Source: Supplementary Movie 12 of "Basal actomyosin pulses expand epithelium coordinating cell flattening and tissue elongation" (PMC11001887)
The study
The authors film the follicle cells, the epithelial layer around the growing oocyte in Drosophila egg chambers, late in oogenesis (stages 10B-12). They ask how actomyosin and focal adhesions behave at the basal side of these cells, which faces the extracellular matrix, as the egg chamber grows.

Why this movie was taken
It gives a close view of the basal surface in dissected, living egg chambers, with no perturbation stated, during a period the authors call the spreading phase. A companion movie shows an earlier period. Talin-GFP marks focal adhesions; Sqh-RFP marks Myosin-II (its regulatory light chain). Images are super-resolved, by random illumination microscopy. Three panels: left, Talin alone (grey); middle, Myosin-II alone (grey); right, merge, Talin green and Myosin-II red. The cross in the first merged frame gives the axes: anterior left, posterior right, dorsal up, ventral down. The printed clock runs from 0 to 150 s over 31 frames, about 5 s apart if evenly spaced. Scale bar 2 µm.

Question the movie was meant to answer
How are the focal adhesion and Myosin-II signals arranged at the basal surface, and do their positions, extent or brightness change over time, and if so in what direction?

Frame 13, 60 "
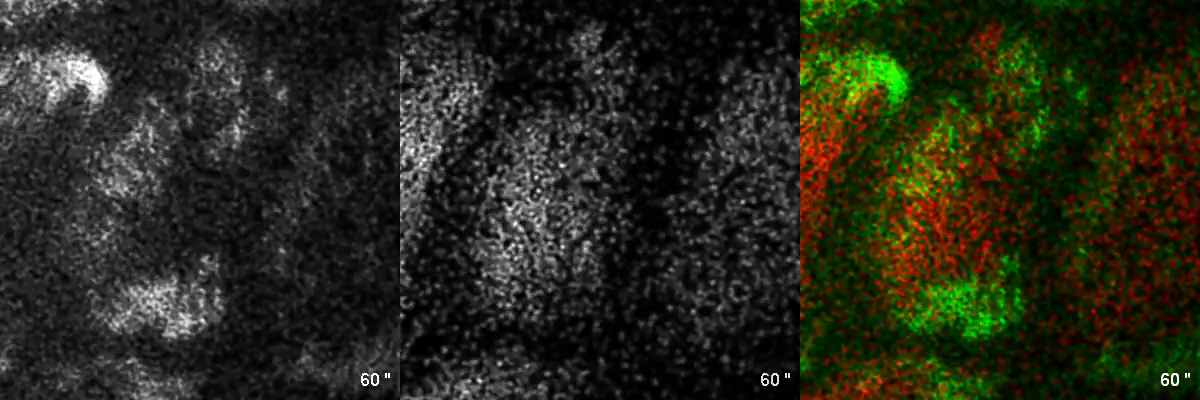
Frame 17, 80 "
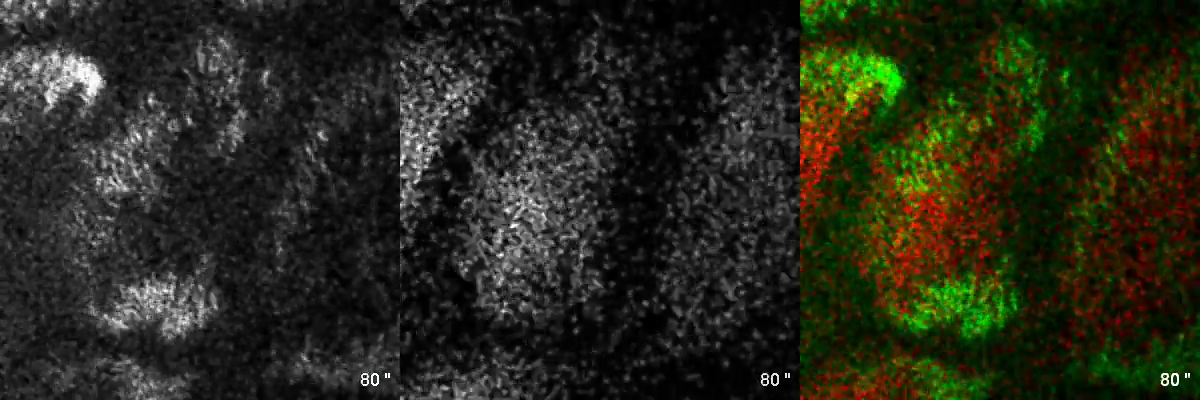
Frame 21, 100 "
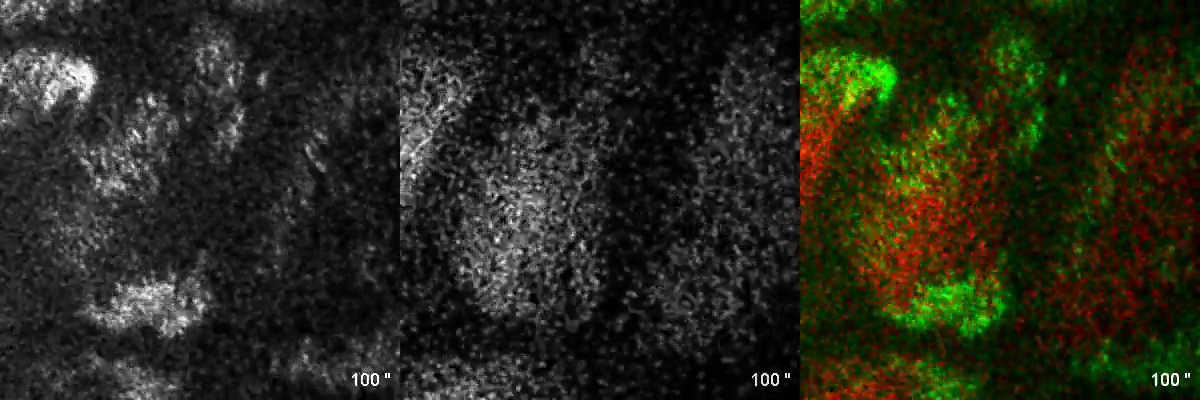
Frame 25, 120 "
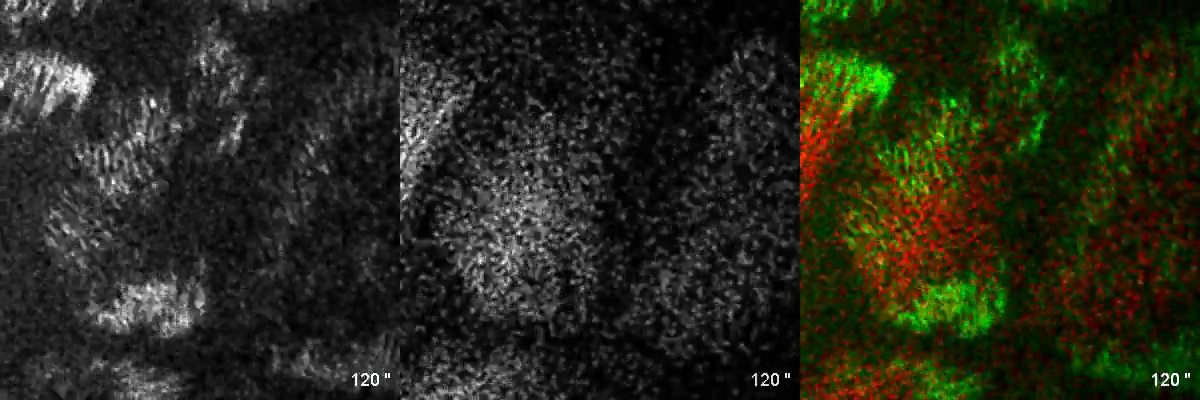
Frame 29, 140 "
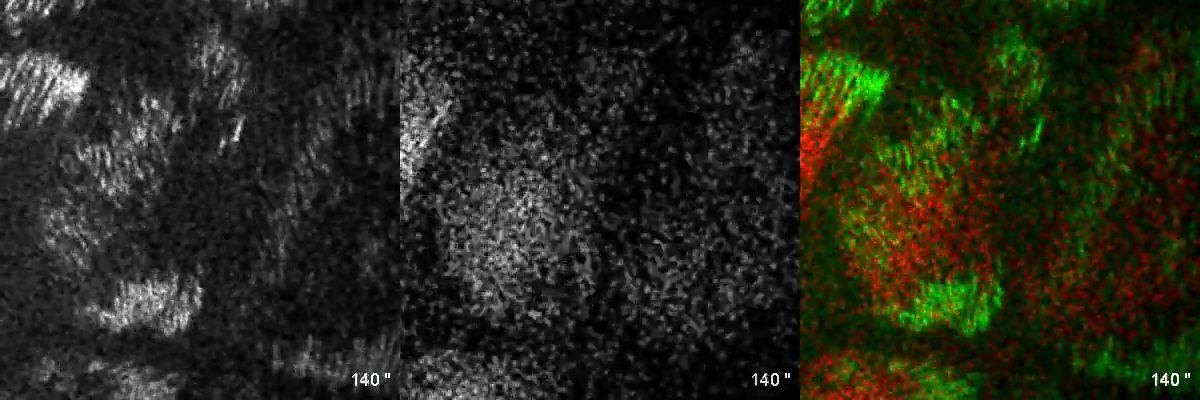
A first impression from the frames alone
The footprint moves perpendicular to its adhesion streaks, by adding streaks side by side. Frames: most streaks run close to dorsoventral, yet patches gain and lose Talin along the anteroposterior axis. The dorsoventral level of the patches, and the gap to the ventral neighbour, stay nearly constant. Established knowledge: in many crawling cells, and in follicle cells during early egg chamber rotation, basal bundles and adhesions lie roughly along the direction of travel. Inference: sideways recruitment of parallel adhesion-bundle units would be a different mode of movement, in which contraction along the bundles does not directly point where the footprint goes.

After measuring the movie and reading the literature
Egg-chamber cells creep crosswise to their adhesion streaks
Cells around the fly egg creep toward its head end while their adhesion streaks stay nearly in place, being gained in front and lost behind, and the source paper already says the streaks lie crosswise to this movement.

Follicle cells around the late Drosophila oocyte hold the matrix with patches of short Talin streaks. The reader saw patches shift anteriorly across dorsoventral streaks, and proposed movement by adding streaks side by side.

What does not hold comes first. By centroid displacement, only 1 of 5 patches moves at 60° or more to its streaks: the ventral one, at 89°. The other four are at 25-52°. A second measure, from lost to gained signal, gives 3 of 5, and the two disagree for the dorsal patch. Three of 5 patches also shift by 0.4-0.6 µm along dorsoventral. In frames 9-24 the streaks are barely resolved and contrast returns abruptly at frame 25, so addition streak by streak is inferred from the sharp frames on either side.

What holds is turnover with anterior advance. All 5 of 5 patches moved anteriorly, the ventral by 1.03 µm, and the central Myosin-II footprint moved too. The streaks did not go along: their anteroposterior displacement was within 0.3 µm in 5 of 5 patches, mostly posterior. The ventral patch's rear edge receded 1.14 µm. A dim control region also correlated near zero shift, which weakens this slightly. Streaks are not fixed in every direction; the left cell's slid 0.62 µm ventrally.

In Movie 10, same phase with F-actin, bundles were near-static along the axis in 3 of 3 cells. LifeAct shifted anteriorly in 3 of 3 and Myosin-II in 2 of 3; only the right cell was clearly crosswise, at 73°. In pre-wave Movie 11 fibres stayed still and the central footprint did not move anteriorly.

The best explanation is posterior-to-anterior crawling by turnover of broadly dorsoventral adhesion-bundle units. Seen here: front gain, rear loss, near-static streaks. Untested here: cell outlines, F-actin in these cells, and cause.

The source already says this. Its Discussion states that mature adhesions are perpendicular to migration, and assemble in front and disassemble behind. Results cite this movie for adhesion dynamics and describe turnover. Supplementary Fig. 9b appears to show this field and 9c the front gain and rear loss; Fig. 2q draws it; Supplementary Fig. 4n shows movement over static collagen. Inhibition of Rac, Arp3, Rho, Rock and Myosin is reported.

Elsewhere, early rotation uses fibres along the travel direction, with stationary front-formed adhesions; keratocytes have crosswise fibres. Nothing new is left beyond per-patch numbers. Interest is low.

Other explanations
(1) Stage or sample drift: rejected for the main effect; AP streak shift is at most 0.3 µm in 5 of 5 patches. A small common ventral-posterior step in frames 1-10 (2-3 px in 4 of 5 patches) may be real drift, opposite to the footprint's motion; probability 0.03 as cause.
(2) Focus or reconstruction/compression change: real in frames 9-24 with a jump at 25, but ventral and lower anterior x positions change monotonically (r -0.98, -0.96) and sharp early and late frames agree; 0.03.
(3) A travelling myosin/Rho pulse in a stationary cell: not excludable from this movie alone, which has no membrane marker; against it, the left cell's MyoII rear edge retreats as the central cell's front advances and the paper tracks outlines; 0.04 as sole cause.
(4) Forward sliding of whole adhesions: rejected, 0 of 8 regions moved anteriorly by more than 0.22 µm. Sliding along the streak axis does occur in the left cell (0.62 µm).

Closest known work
Nearest: PMC11001887, the source (opened): same movie, same phase, same statement; what is left is only per-patch angles and the static-streak measurement. PMC8610420 (opened): in early egg-chamber rotation front-formed adhesions also stay put and disassemble near the rear, but fibres run along the travel direction and treadmill end-on. PMC6050267 (opened): keratocyte stress fibres are almost perpendicular to migration with adhesions left and right, but single cells, with fibres rotating round the cell body. PMC12582641 (search summary only, not opened): review of that rotation.

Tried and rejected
Whole-frame registration, dominated by patch motion and static screen content. Streak angles in frames 9-24, unresolved. Ventral front-edge half-maximum, threshold-sensitive: -0.10 µm against 26 px. Movie 11 right-cell 'anterior shift' (1.68 µm by centroid, 2.38 by edge): rejected because the box takes in the brightening central cell while its fibres show zero shift. Movie 11 patches' small DV shifts (ventral adhesions 0.64, central MyoII 0.76 µm dorsal) fit pre-wave contraction and were not pursued. Movie 10 right-cell front edge +2.89 µm, catches a neighbour at the margin; Movie 10 top-middle streak angle, coherence 0.11. Loss-to-gain axis for the upper anterior patch (260°), box includes the gaining lower patch.

